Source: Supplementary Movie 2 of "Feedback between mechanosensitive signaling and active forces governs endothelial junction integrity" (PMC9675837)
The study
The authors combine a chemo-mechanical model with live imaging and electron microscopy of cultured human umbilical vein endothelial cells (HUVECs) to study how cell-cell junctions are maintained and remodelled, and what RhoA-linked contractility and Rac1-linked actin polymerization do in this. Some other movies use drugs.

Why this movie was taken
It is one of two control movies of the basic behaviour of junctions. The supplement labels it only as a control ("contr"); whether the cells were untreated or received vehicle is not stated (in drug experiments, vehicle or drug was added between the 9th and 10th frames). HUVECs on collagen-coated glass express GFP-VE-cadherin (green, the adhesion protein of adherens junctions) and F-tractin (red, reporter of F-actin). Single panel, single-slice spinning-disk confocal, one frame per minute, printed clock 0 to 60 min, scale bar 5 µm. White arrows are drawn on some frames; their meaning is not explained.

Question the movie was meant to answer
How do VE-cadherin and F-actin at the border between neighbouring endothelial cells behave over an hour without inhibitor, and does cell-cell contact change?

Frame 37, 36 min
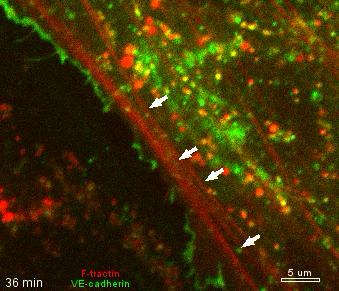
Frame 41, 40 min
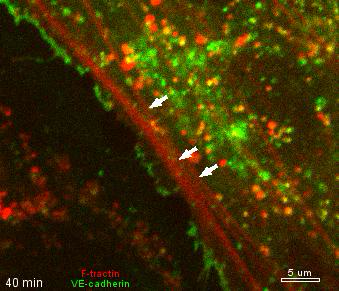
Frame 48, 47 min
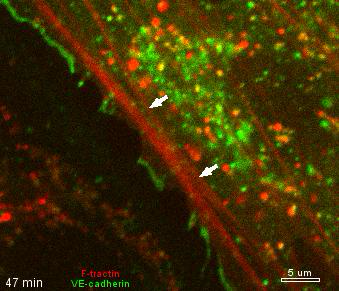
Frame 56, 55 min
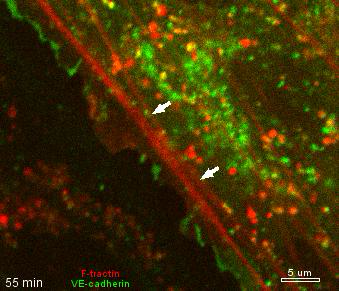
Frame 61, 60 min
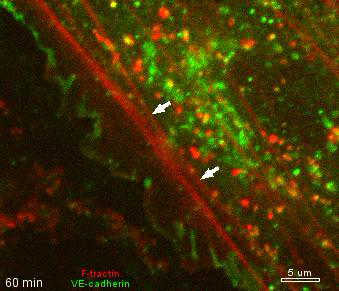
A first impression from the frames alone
Long-lived gaps are covered almost together by a burst of F-tractin lobes. Seen: openings that had stayed open for over ten minutes are covered within a few minutes. The upper lobe reaches about 5 µm from the bundle between the 54 and 55 min frames. The lower lobe grows at 56 to 58 min, and the small upper gap nearly vanishes at the same time. Known: in other endothelial work, low local VE-cadherin favours Arp2/3-driven junction-associated lamellipodia. Inference: that local rule explains where the lobes form but not why sites of different age and size fire together after a long wait. A shared trigger, such as a tension drop, a calcium pulse or neighbour movement, or a gap-size threshold could synchronise them.

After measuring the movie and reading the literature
Two old gaps close within minutes
In one movie, two lasting holes between blood-vessel lining cells are covered by two sheet-like protrusions that start one to two minutes apart; the covering is known gap healing, and one pair cannot show whether the timing is more than chance.

Whether these gaps closed together for a reason cannot be settled: there is one burst in one movie, no test for this pair against many others, and no calcium, Rac1 or tension signal. What can be settled is what happened.

Endothelial cells keep their layer closed by pushing thin actin sheets across places where contact is lost. Here three gaps were covered by two such lobes. Contrast-stretched frames show the gaps as areas darker than the neighbouring cell; the upper held about 8-12 µm2 at frames 39-53 and the lower about 6.5-11 µm2 at frames 40-49. At frames 55-56 an F-tractin lobe appears over the upper gap, its edge going from 2.6 to 5.2 and then 7.0 µm; the lower lobe starts one to two minutes later. Sharpness, brightness and drift show no step.

Three details change the first reading. The small upper gap is not a separate event: the same lobe covers it from the VE-cadherin loop between the two gaps. The wait was not silent: the upper gap was shrinking at frames 54-55, and the lower was partly covered at frames 50-52. And one of four coverings was alone, at frames 37-42, though that gap was small and my event detector missed its lobe.

That leaves two close onsets. With five to seven lobes an hour, some pair within two minutes is expected in about half to four fifths of movies. This pair, however, has a chance of only about 0.1-0.2 by simple arithmetic, which speaks for a link. A lobe travelling along the edge would have to move several times faster than those measured, although by frame 57 the fronts were only about 5 µm apart. The actin bundle moves outward, mostly with the whole cell, leaving about 0.17 µm over frames 55-57: too small beside the jitter to show a tension drop, but not excluding one. I hold chance at about 65%, a shared trigger at 20%.

Movie 1, the one other testable control, shows the covering in sequence, one lobe sweeping both ways, so the burst repeats in 0 of 1.

The paper reports local protrusions restoring contact, citing this movie; its averaged curves hide timing between gaps. A review says such protrusions occur simultaneously or with different delays within one cell, and argues for local control. The covering is known; only the timing of one pair is left over.

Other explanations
A. Shared trigger in the cell (calcium, tension drop): about 20%. For: onsets 1-2 min apart at separate sites; pair-specific chance only about 0.1-0.2; over f55-57 the bundle moves outward 3.2 px and the cell body only 1.9 px, leaving about 1.3 px (0.17 µm), with 0.5-0.9 px of it at f55, just before the upper lobe. Against: that residual is small beside frame-to-frame jitter (sd 0.8 px), a larger common shift at f37 came without such a pair, and bundle red stays about 140-167 in the upper regions. Calcium, Rac1 and tension: untested.
B. One laterally travelling lobe linking upper to lower: about 12%. For: it does explain upper plus small gap; Movie 1 has a V-shaped kymograph at roughly 1.3-1.9 µm/min; the f9-16 lobe here travels about 15 µm in 6-7 min; at f57 the fronts are only about 5 µm apart. Against: front at f56 (about 22 µm) to the lower start (33-37 µm) in about 1 min is several times faster, and the lower lobe spreads towards the upper one.
C. Gap-size threshold: about 2%. Against: upper gap largest at f51-52 and shrinking by f54-55; lower 9-11 µm2 at f42-46 without firing.
D. Focus step or splice: about 1%.
E. Neighbour movement: not testable here; registration of its vesicles was too noisy.

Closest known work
Nearest opened: PMC7815704 (JAIL review; passages): gap formation activates Rac/WAVE/Arp2/3 protrusions that close gaps; protrusions occur simultaneously or with different delays at different junction sites of the same cell, argued as independent local control. Same: process and mixed timing. Left over: only the measured timing of one pair of old gaps.
PMC9675837 (source; passages and figures): same gap covering; does not treat timing between gaps.
PMC4320108 (Breslin 2015; opened, passages): local lamellipodia in HUVEC fill a gap after recoil of cortical fibres under thrombin; no synchrony test in the passages read.
PMC6119192 (opened, passages): zebrafish junction-based lamellipodia, median 6 min; different setting.
PMC5738342 and PMC12454053: search abstract only. Martinelli 2013 is cited in the review; the id I tried was not in the open collection, so it is unread.

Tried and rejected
Ridge-referenced edge distance: noisy; replaced by a fixed axis. Bundle recoil as a tension-drop marker: looked large at f57 (2-5 px); after registering the cell body the same way most is shared jitter, leaving about 1.3 px over f55-57, neither proof nor exclusion. Gap area after f55: green reference jumps, so only f<=55 areas and the visual closure are relied on. Neighbour movement: too noisy. Event detector: also missed the f37-42 lobe that is visible by eye, so its absences do not count. Movie 1 kymograph as positive control recovers the lobe seen by eye. Synchrony simulation is rough, any-pair, with a hand-counted number of onsets; the pair-specific figure is arithmetic, not a run test.

